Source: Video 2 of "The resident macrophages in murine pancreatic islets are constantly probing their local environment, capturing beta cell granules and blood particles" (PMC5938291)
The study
The authors use live two-photon microscopy of explanted mouse pancreatic islets, with electron microscopy and T cell assays, to study how resident macrophages interact with beta cells and blood vessels.

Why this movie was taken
It illustrates a method for measuring macrophage membrane dynamics. Islets are from Cx3cr1+/GFP mice; GFP (green) marks macrophages. Top row: low glucose (3.8 mmol/l). Bottom row: high glucose (25 mmol/l). Whether both rows show the same cell is not stated. Left, boxed: maximum intensity projection of one macrophage; box about 60 x 60 µm. Middle: computed, colour-coded map accumulating the change between successive segmented images; its exact colour scale is not given. Right, appearing later: first-time-point area (green) over the area accumulated from all time points (purple), with a printed percentage; 0% means no change from the initial shape. Stacks every 30 s, 31 stacks, 15 min; clock in min:sec. The ending is a computed summary.

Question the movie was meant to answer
How do macrophage shape and the area covered change over 15 min, and do they differ between the two glucose concentrations?

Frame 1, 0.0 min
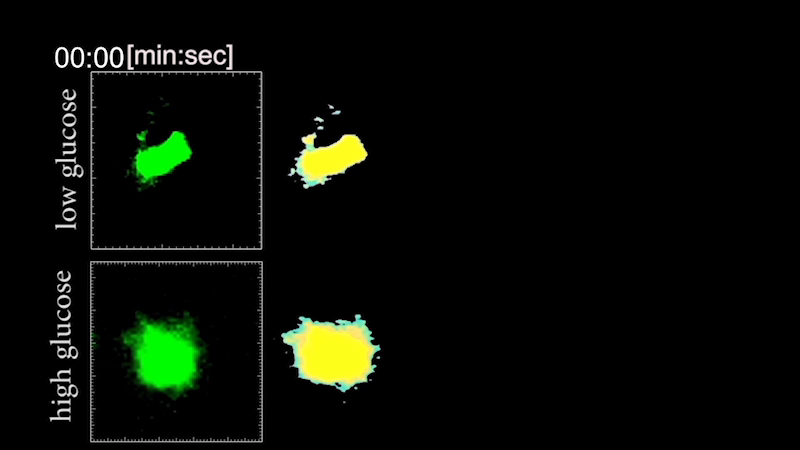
Resident macrophages of the pancreatic islet live among beta cells and alongside capillaries, and in other work they extend thin, actin-driven processes that sample both. Beta cells metabolise glucose, depolarise and secrete insulin together with ATP and other granule contents. At 3.8 mmol/l glucose they should be nearly silent and at 25 mmol/l strongly active, so the experiment asks whether a macrophage remodels its membrane differently beside active beta cells. The signal could be a secreted product such as ATP, or glucose could act on the macrophage itself; this assay alone cannot separate them.

GFP from the Cx3cr1 locus fills the cytoplasm, so it outlines each cell. In low glucose the macrophage has a compact, elongated body about 20 µm long, with small protrusions concentrated at one end. The specks beyond them are probably parts of a thin process whose connecting stretches are too dim to detect. In high glucose the macrophage is broader and rounder, with a ragged fringe around much of its edge, possibly short ruffles or processes, though dim or out-of-focus signal could contribute.

This starting difference cannot be assigned to glucose, since these may be different cells. The maps' graded rims do not yet demonstrate movement at time zero.

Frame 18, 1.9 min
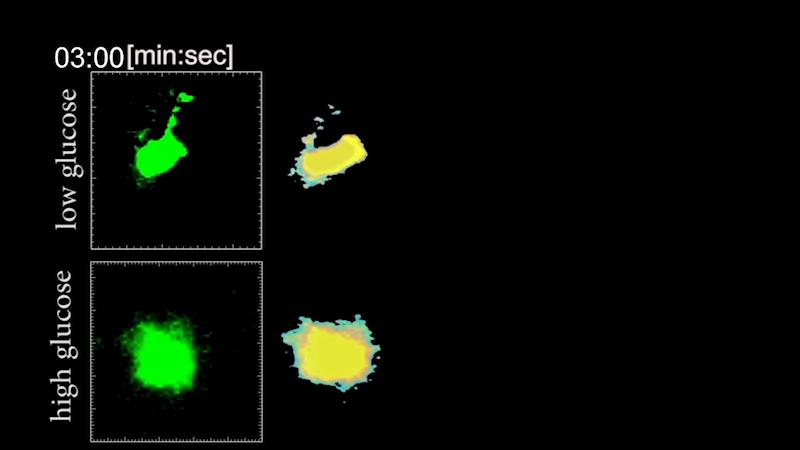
In low glucose, the macrophage sends out a new process from the smooth end of its body, so that end was not quiescent. A short bud appears by 1:00, lengthens into a stalk with a swollen tip by 2:00, and by 3:00 is thin and beaded, with its tip roughly 14 µm from the body. That is several micrometres per minute, plausible for actin-driven protrusion. The adjoining end of the body tapers, suggesting that cytoplasm is drawn into the stalk. A pre-existing thin process filling with GFP-bearing cytoplasm could look similar. The growth is directional, but no target, such as a vessel or beta cell, is visible.

In high glucose, the macrophage keeps its rounded body, and its fringe only flickers, without a lasting extension. So, over these three minutes, a macrophage can make a large protrusion without strong glucose stimulation of its surroundings, although beta cell activity itself is not measured here.

Both maps shade inward but keep their initial outlines and omit the new process, so they cannot gauge its extension.

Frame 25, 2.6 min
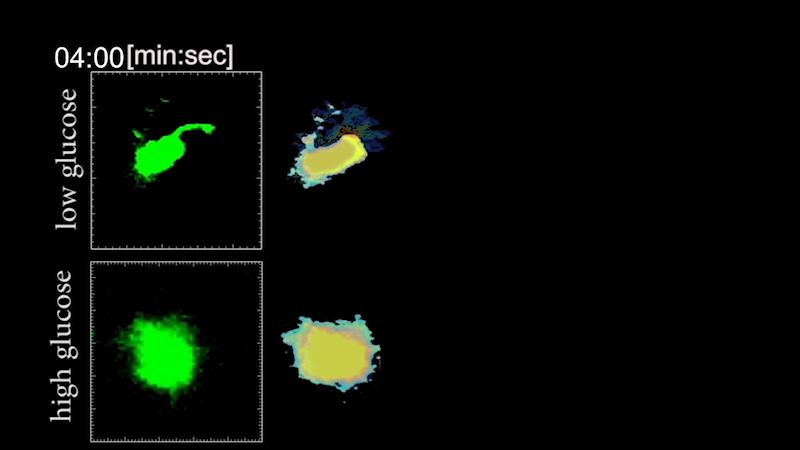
In low glucose, the macrophage swings its process sideways instead of lengthening it. The beaded thread first becomes a continuous stalk with a hooked tip, then curves over the adjoining end of the body. The tip is displaced by about 14 µm in roughly a minute or less, yet the process remains about 12–13 µm long. Cytoplasm probably refilled its thin stretches, while actin remodelling and myosin contraction bent it. Withdrawal of one process and growth of another is possible between samples, but would require very fast protrusion, and the hooked intermediate favours bending. Sweeping would let one process sample several neighbours, although no contacts are visible.

In high glucose, the macrophage keeps its rounded body, and its fringe changes no more than its usual flicker.

The low-glucose map now gains a fan beyond the body, but nearly the whole fan fades in at once, including places the process has not visibly occupied. It therefore does not record this swing, and the live cell alone shows the sweep.

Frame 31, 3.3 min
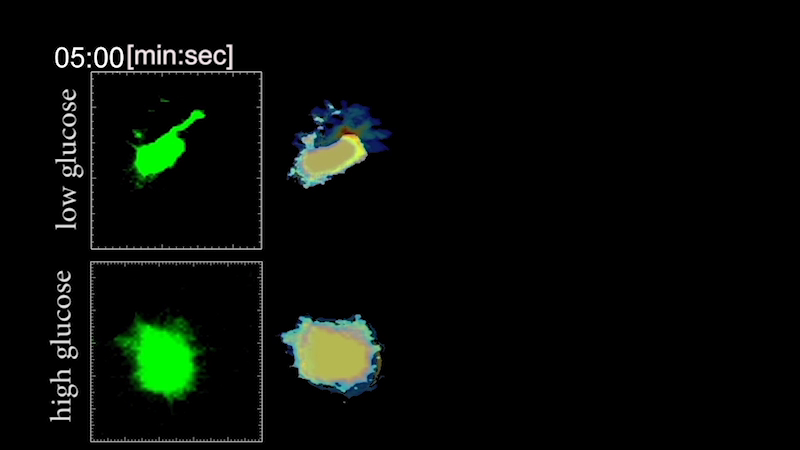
In low glucose, the macrophage swings its bent process partway back and straightens it. By 5:00 the tip, now slightly swollen, has moved about 7 µm, while the process stays about 12–13 µm long and rooted at the same end of the body. This reversal supports sweeping by one persistent process, with little net growth. Actin turnover and myosin tension along the shaft probably straighten it; release from an unseen attachment is also possible. The bent shape at 4:00–4:30 is one repeated image, so it does not show that the process paused. Returning through nearby space lets the macrophage re-sample it without moving its body.

In high glucose, the macrophage sends out no comparable process. Its lower margin lies about 2 µm farther out at 5:00 than at 4:30, but the whole cell image shifts about 1.5 µm the same way and its area hardly changes. Most of this is therefore displacement, probably tissue drift or a focus change, rather than spreading.

Neither map can be read as a record of these movements: the low-glucose fan and the thin crescent beside the high-glucose cell brighten gradually, even while the live cells are unchanged.

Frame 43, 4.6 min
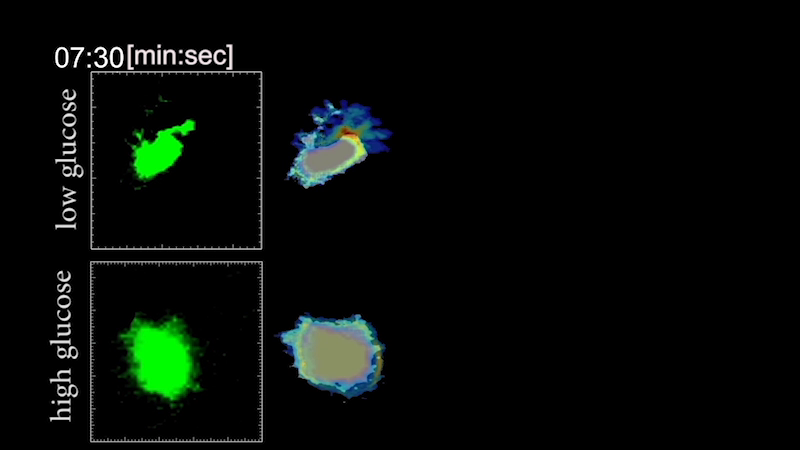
In low glucose, the macrophage keeps sweeping its process back and forth, then begins to shorten it. From 5:00 to 5:30 the process swings upright by about 8 µm at the tip, which broadens into a T. The broadening could be a small ruffle, a nascent branch or spreading on an unseen surface. The process then bends farther over the body, reaching about 15 µm as a beaded thread, and swings back by roughly 19 µm at the tip. The clock reads 6:30 on both sides of this swing, so its speed is uncertain. It is then thicker and reaches only about 9 µm, suggesting that beads of cytoplasm were drawn back into the shaft. The still periods, 5:30–6:00 and 6:30–7:30, are repeated images, not evidence of rest. Its similar root supports pivoting by actomyosin, although rapid retraction and regrowth remains possible.

In high glucose, the macrophage sends out no process but becomes oval, with its saturated core changing from about 22 by 20 µm at the start to about 25.5 by 19 µm by 6:30. The lower margin lies about 4 µm farther out while the opposite margin hardly moves, so drift alone does not explain it; slow cortical reshaping or rotation in depth could.

The maps fade steadily even while the cells are unchanged, so they do not time these events.

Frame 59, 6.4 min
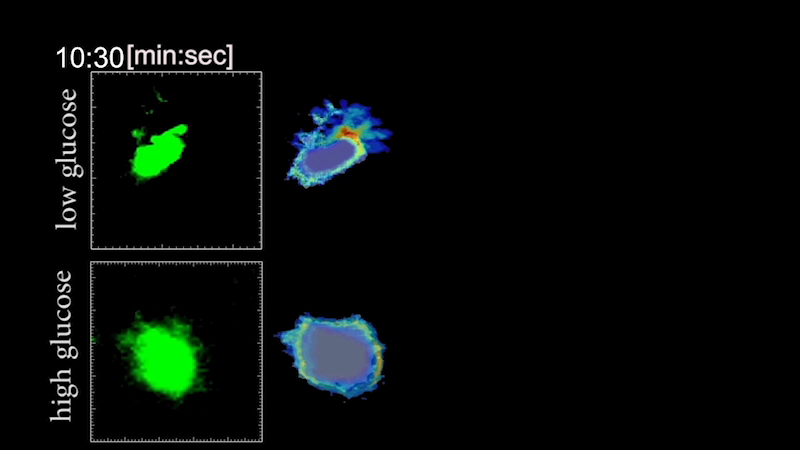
In low glucose, the macrophage keeps probing the same flank, but its process now seems to fold against the body as well as pivot, and it shortens overall. It first reaches outward by about 6 µm, arching to about 11 µm from the body. By 8:30 only a short tip projects from the body's end, while the shoulder where the process was rooted has filled out. By 9:00–9:30 the process lies along the shoulder again, its swollen tip almost where the short tip had been, then stands clear as a thin thread. By 10:30 it is thicker and reaches only about 4–5 µm. Probably its base lay over the body in this projection, as the nearly unchanged tip position suggests, though resorption and regrowth from another root fits too. Thickening with shortening suggests cytoplasm moving back into the shaft. The pauses at 8:30–9:00 and 9:30–10:00 are repeated images, so they say nothing about the cell's rhythm.

In high glucose, the macrophage still sends out no long process and keeps its oval shape; its shifts of 1–2 µm could be drift.

The low-glucose map strengthens near the process base without widening, but it brightens everywhere together, so this does not date any remodelling.

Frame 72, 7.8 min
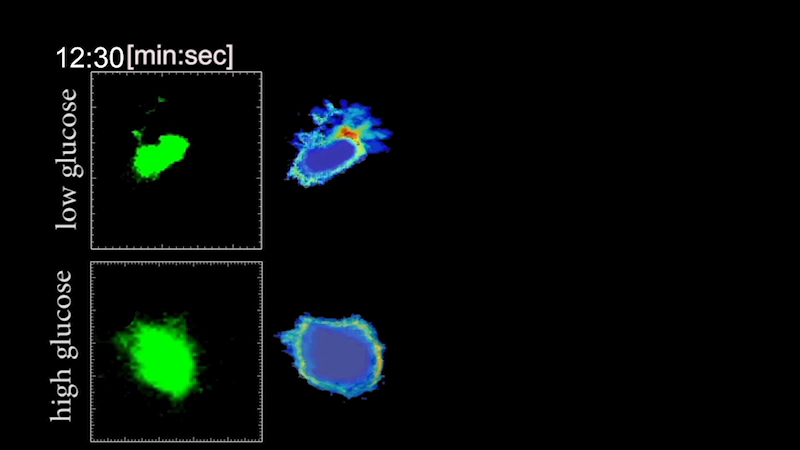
In low glucose, the macrophage swings its process upright and then takes it back into the body outline. By 11:00 the process, which had pointed outward along the body's end, is a thick stalk standing about 4–5 µm clear with a broadened tip, beside a blunt stub on the shoulder. At 12:00 the stub is gone and the tip is rounded, with a faint dark spot less than 1 µm wide, perhaps a curled tip, a ruffle closing around fluid, or noise. By 12:30 no stalk remains and the end of the body is broader and blunter. The stalk was already short, so this last loss looks like the end of a gradual shortening. It fits actomyosin-driven retraction, with cytoplasm returning to the body, but the process could instead lie over the body in projection. The specks beyond the other flank partly persist, so any withdrawal is local.

In high glucose, the macrophage stays oval, and only its fringe flickers.

Neither map gains new territory, and their steady brightening cannot be tied to this withdrawal.

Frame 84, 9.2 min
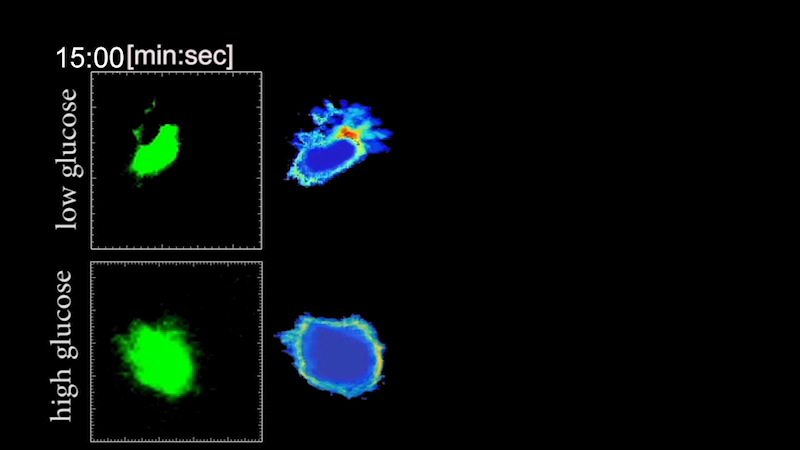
In low glucose, the macrophage rebuilds the end of its body that took up the process, first pointing it outward, then bending it upright. By 13:00 the blunt end tapers into a short point, which changes little through 14:00. By 14:30 the point is gone and a rounded knob stands on a broad neck at the same end. By 15:00 the knob has merged into a lobe about 7 µm wide, leaving the body crescent-shaped. The lobe is much thicker than the earlier thread, so cytoplasm probably flowed into it as the cortex contracted and actin remodelled; rotation of the cell end in depth could look similar. No long process regrows, so the macrophage ends reshaping its body rather than reaching far.

In high glucose, the macrophage stays oval, about 25 by 19 µm across its bright core, with fringe flicker and shifts of about 1–2 µm. Its map has a marked rim, to which small edge fluctuations, these shifts and its change of shape could all contribute. With one example per condition, the contrast cannot establish a glucose effect.

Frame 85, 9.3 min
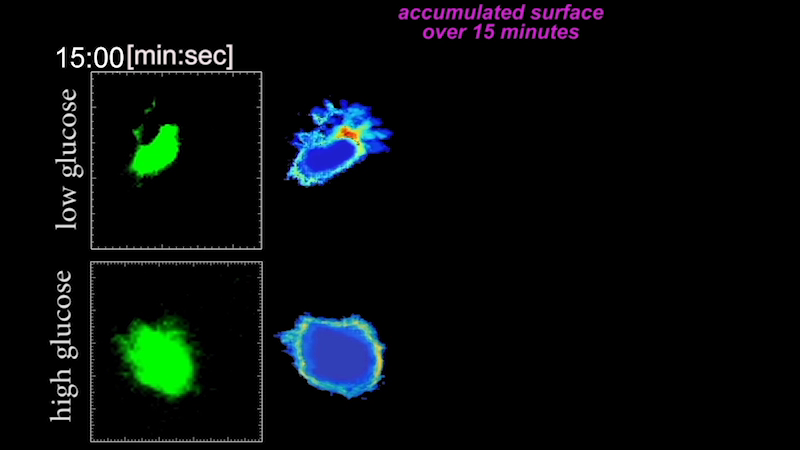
Neither macrophage changes here: the recording has ended at 15:00, and the low-glucose cell keeps its crescent shape while the high-glucose cell stays oval. This stillness is the end of sampling, not a pause in the cells' behaviour.

The heading for the accumulated surface introduces the next measure, the total area each macrophage covered at any time, although no result is shown yet. For a sentinel cell, that area approximates how much neighbouring tissue its membrane could sample. It should capture the low-glucose macrophage's sweeps even though its process was later taken back. It counts a revisited place only once, however, so it will understate the repeated remodelling near the process base. Fringe flicker or drift can also add area, and the same extension gives a larger percentage in a smaller cell, which matters because the low-glucose macrophage started out more compact.

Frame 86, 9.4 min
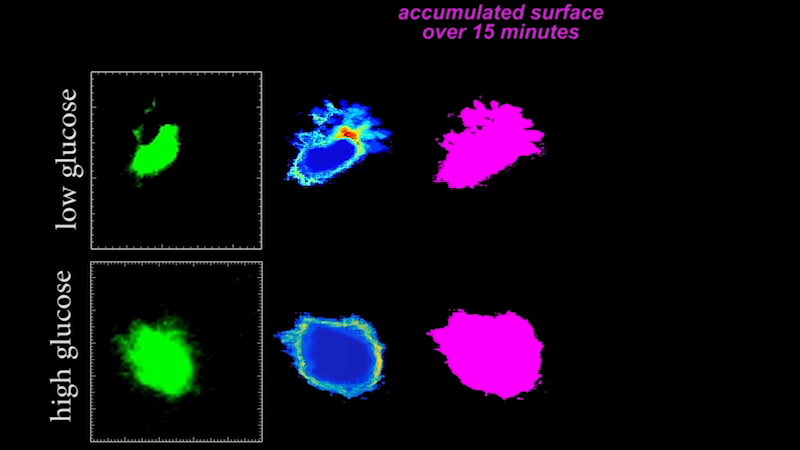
By sweeping one process across its flank, the low-glucose macrophage has sampled much more space than its body occupies at any one moment. Its accumulated area joins the body to a broad, notched fan on the side where the process swung, while the opposite flank stays close to the body. The notches probably mark gaps between successive process positions, and some outer fragments may come from the faint thin process seen from the start. The hotspot near the process base disappears into uniform fill, because revisits count only once.

The high-glucose macrophage leaves a compact area without a fan, as expected from fringe flicker, small shifts and slow elongation of one body. One pointed corner projects where a fringe tuft stayed, but no long sweeping process was seen there.

Total coverage alone does not show which cell was more dynamic. Across the live views the high-glucose macrophage covers more ground, about 750 µm² against about 590 µm², yet it is also larger at every moment. A large, steady cell can outdo a small, probing one; the starting area is needed to separate them.

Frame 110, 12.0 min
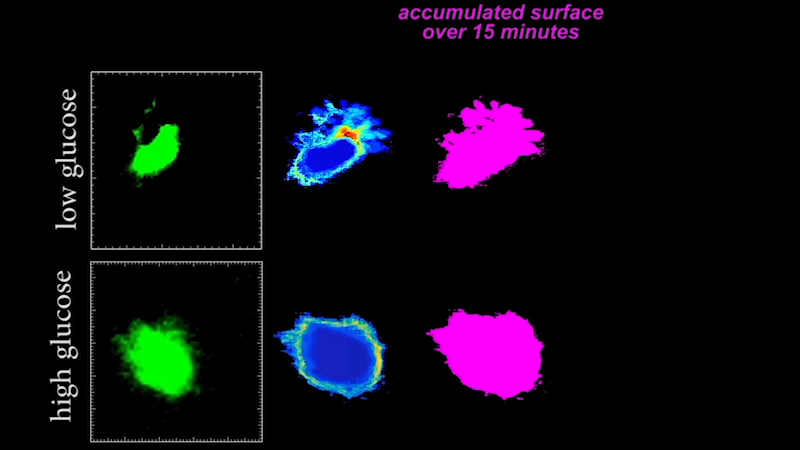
Neither macrophage changes here. The summary is being held still after the recording ended, so this interval adds no information about either cell's behaviour.

The finished maps do suggest that both macrophages stayed in place while remodelling their edges. Each has a uniform core, probably ground the cell body occupied throughout, surrounded by a rim of change. A migrating cell would probably have left a trail of change across its body instead. This fits a resident cell that surveys its surroundings by moving membrane rather than by crawling, although 15 minutes is too short to exclude slow migration. In low glucose the remodelling is strongly one-sided, on the flank where the process swung. In high glucose it forms a fairly even rim, as expected from fringe flicker, with drift or noise at the edge as possible contributors. The starting area is still not shown, so the coverage gained cannot yet be compared.

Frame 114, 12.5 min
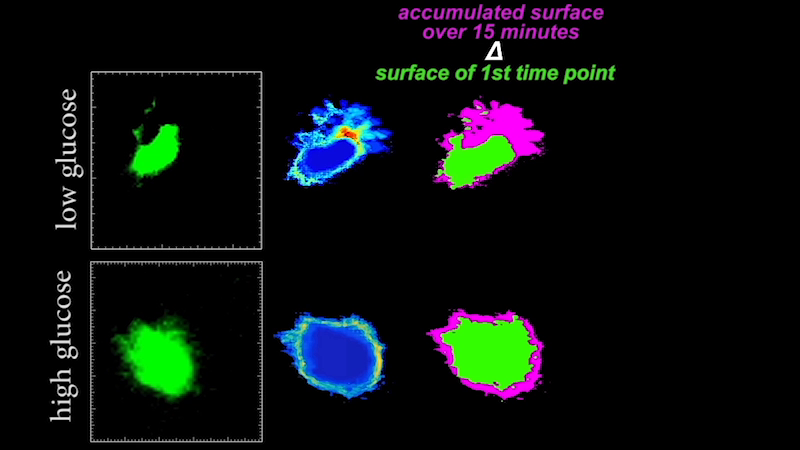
Neither macrophage is moving, since recording has ended, but adding its starting outline shows how much new ground it reached. The low-glucose macrophage covered roughly two and a half times its starting area, mostly in the fan on one flank and beyond the end that sent out the process; its opposite flank gained only a thin rim. Small detached starting patches lie inside the fan, supporting the idea that its outer fragments include the faint process present at the outset. Part of the fan was therefore not newly reached.

The high-glucose macrophage already filled most of its final area and gained a narrow rim all round. The rim is thicker below, matching the elongation of the body toward that margin. Gain on every side fits fringe flicker, but does not exclude drift: the whole cell shifted back and forth by about 1 µm between images, and such jitter also adds a rim all round.

This comparison counts only ground gained, so retraction inside the starting outline goes unseen, and a dim first image would inflate the gain.

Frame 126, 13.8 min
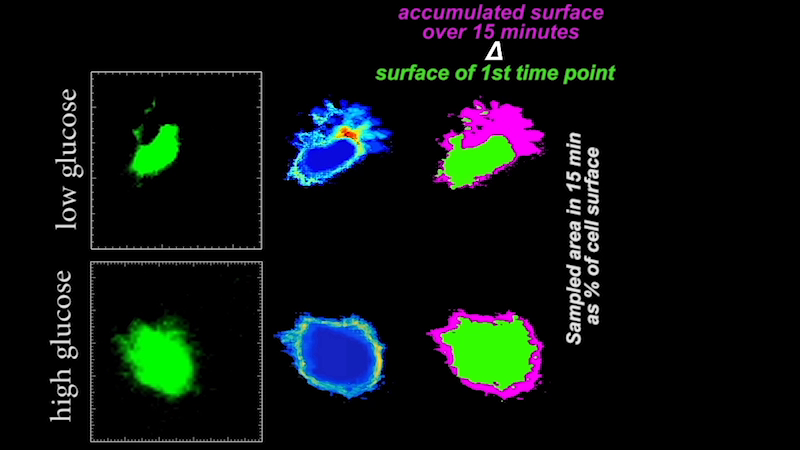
Neither macrophage moves here, because recording ended at 15:00; the new heading only names the measure, and no percentage is shown yet. It expresses the sampled area as a share of the cell's own projected area, asking how much tissue a macrophage's membrane reaches relative to its size. "Sampled" is an inference: membrane entering a place could let receptors there meet ATP, granule contents or a vessel wall, but these outlines show neither contact nor uptake. "Cell surface" here means a flat outline, so processes moving in depth, and ruffles that add membrane over the body, go largely uncounted.

The low-glucose macrophage should score higher, because its fan is large relative to its starting outline, while the high-glucose cell gained mainly a rim.

The summary panels are not drawn to quite the same proportions as the live views, so spans read from them are unreliable, whereas a percentage is unaffected by scale.

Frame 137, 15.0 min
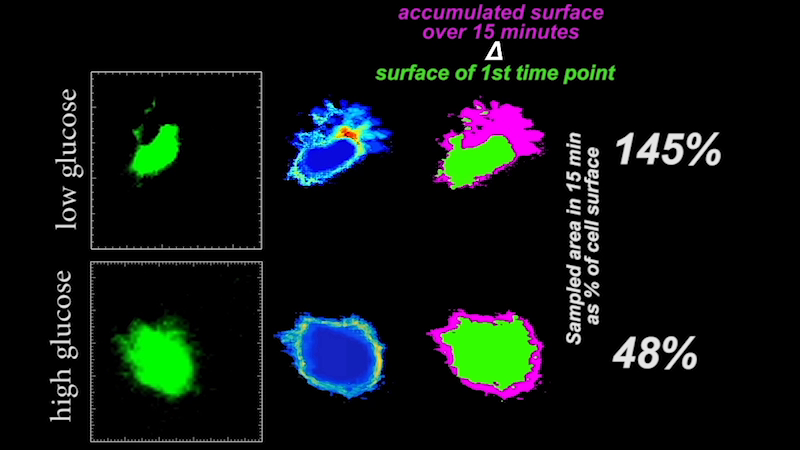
Neither macrophage moves, as recording has ended, but the percentages now put numbers on their probing: 145% in low glucose and 48% in high glucose. Because 0% means no change from the initial shape, the low-glucose macrophage reached new ground about 1.45 times its starting area, for a total near 2.5-fold. Most of that came from one flank, where extension and sweeping, probably actin-driven, let a small cell survey widely without crawling.

The high-glucose score need not mean strong probing. Around a body some 24 µm wide, an edge advance of only 2–3 µm on all sides would give about 48%. Slow elongation, fringe flicker and back-and-forth shifts of the whole cell by 1–2 µm could supply that; the shifts alone could account for roughly half or more of it.

The threefold gap is also partly due to size, since the low-glucose cell started smaller. Active beta cells might restrain sweeping through secreted signals, but that is a guess. ATP, for one, is reported to enhance islet macrophage pseudopod dynamics [PMC12336127], which would predict the opposite. One example per condition shows how the measure works, not a glucose effect.

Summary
Islet macrophages live among beta cells and capillaries and, in other work, survey them with actin-driven processes. Here GFP-filled cytoplasm outlines each cell, but beta cells, vessels and secretion are not visible.

The low-glucose macrophage kept its body in place and probed from one end. A bud at 1:00 became a process reaching about 14 µm by 3:00, which bent over the body, swung partway back by 5:00 and swept repeatedly, with tip swings of 7–19 µm. From about 7:00 its reach declined, from 15 µm to about 7 µm by 9:00 and 4–5 µm by 10:30, and it was gone from the outline by 12:30. That end then formed a knob (14:30) and a thick lobe (15:00). Actin growth and myosin contraction probably drove this, with cytoplasm moving between shaft and body.

The high-glucose macrophage sent out no long process. Its fringe flickered and its bright core lengthened from about 22 by 20 µm to about 25.5 by 19 µm by 6:30, staying oval to the end.

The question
The movie answers the first half clearly for these two examples, and the glucose comparison only partly. In low glucose the macrophage extended, swept and withdrew a process (1:00–12:30); the final frame gives 145% sampled area, mostly a fan on one flank. In high glucose the macrophage gained a rim, scored 48%. The cells therefore differ, with less new ground relative to size in high glucose. Whether glucose caused it is not shown: there is one example per condition, identity is unstated, and starting shapes differ at 0:00. A smaller starting area raises the percentage, while dim edges and whole-cell shifts of 1–2 µm add to it. Retraction and revisits are not counted. Only 23 different live images appear over the 31 clock steps, and the map's final result fades in gradually, so apparent pauses are display repeats, fast swings cannot be timed exactly, and the map does not date events.

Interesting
First, one process seems to sweep like an arm (3:00–7:00) and then shorten stepwise until it is taken back (7:00–12:30). This could let a macrophage sample many neighbours cheaply. I am moderately confident, because the sampling permits retraction and regrowth between images. Faster volumetric imaging with an F-actin reporter, with and without myosin inhibition, would test it.

Second, the process tip at 12:00 held a faint dark spot under 1 µm wide, just before withdrawal. It could be a ruffle enclosing fluid, and so uptake of beta cell products, or merely a curled tip or noise in one image. My confidence is very low. Fluorescent dextran in the medium, or labelled insulin granules, would show whether cargo enters there.

Third, the high-glucose body slowly became oval without probing. Drift alone does not explain this, because one margin advanced about 4 µm while the opposite one hardly moved, but rotation or focus could mimic it; confidence is moderate. ATP released by stimulated beta cells is reported to enhance macrophage pseudopod dynamics [PMC12336127], so a quieter macrophage in high glucose would be unexpected if ATP dominated. Following one macrophage through low, high and low glucose, with registered stacks and beta cell calcium imaging, would test this. Blocking ATP receptors could then separate beta cell signals from glucose itself.

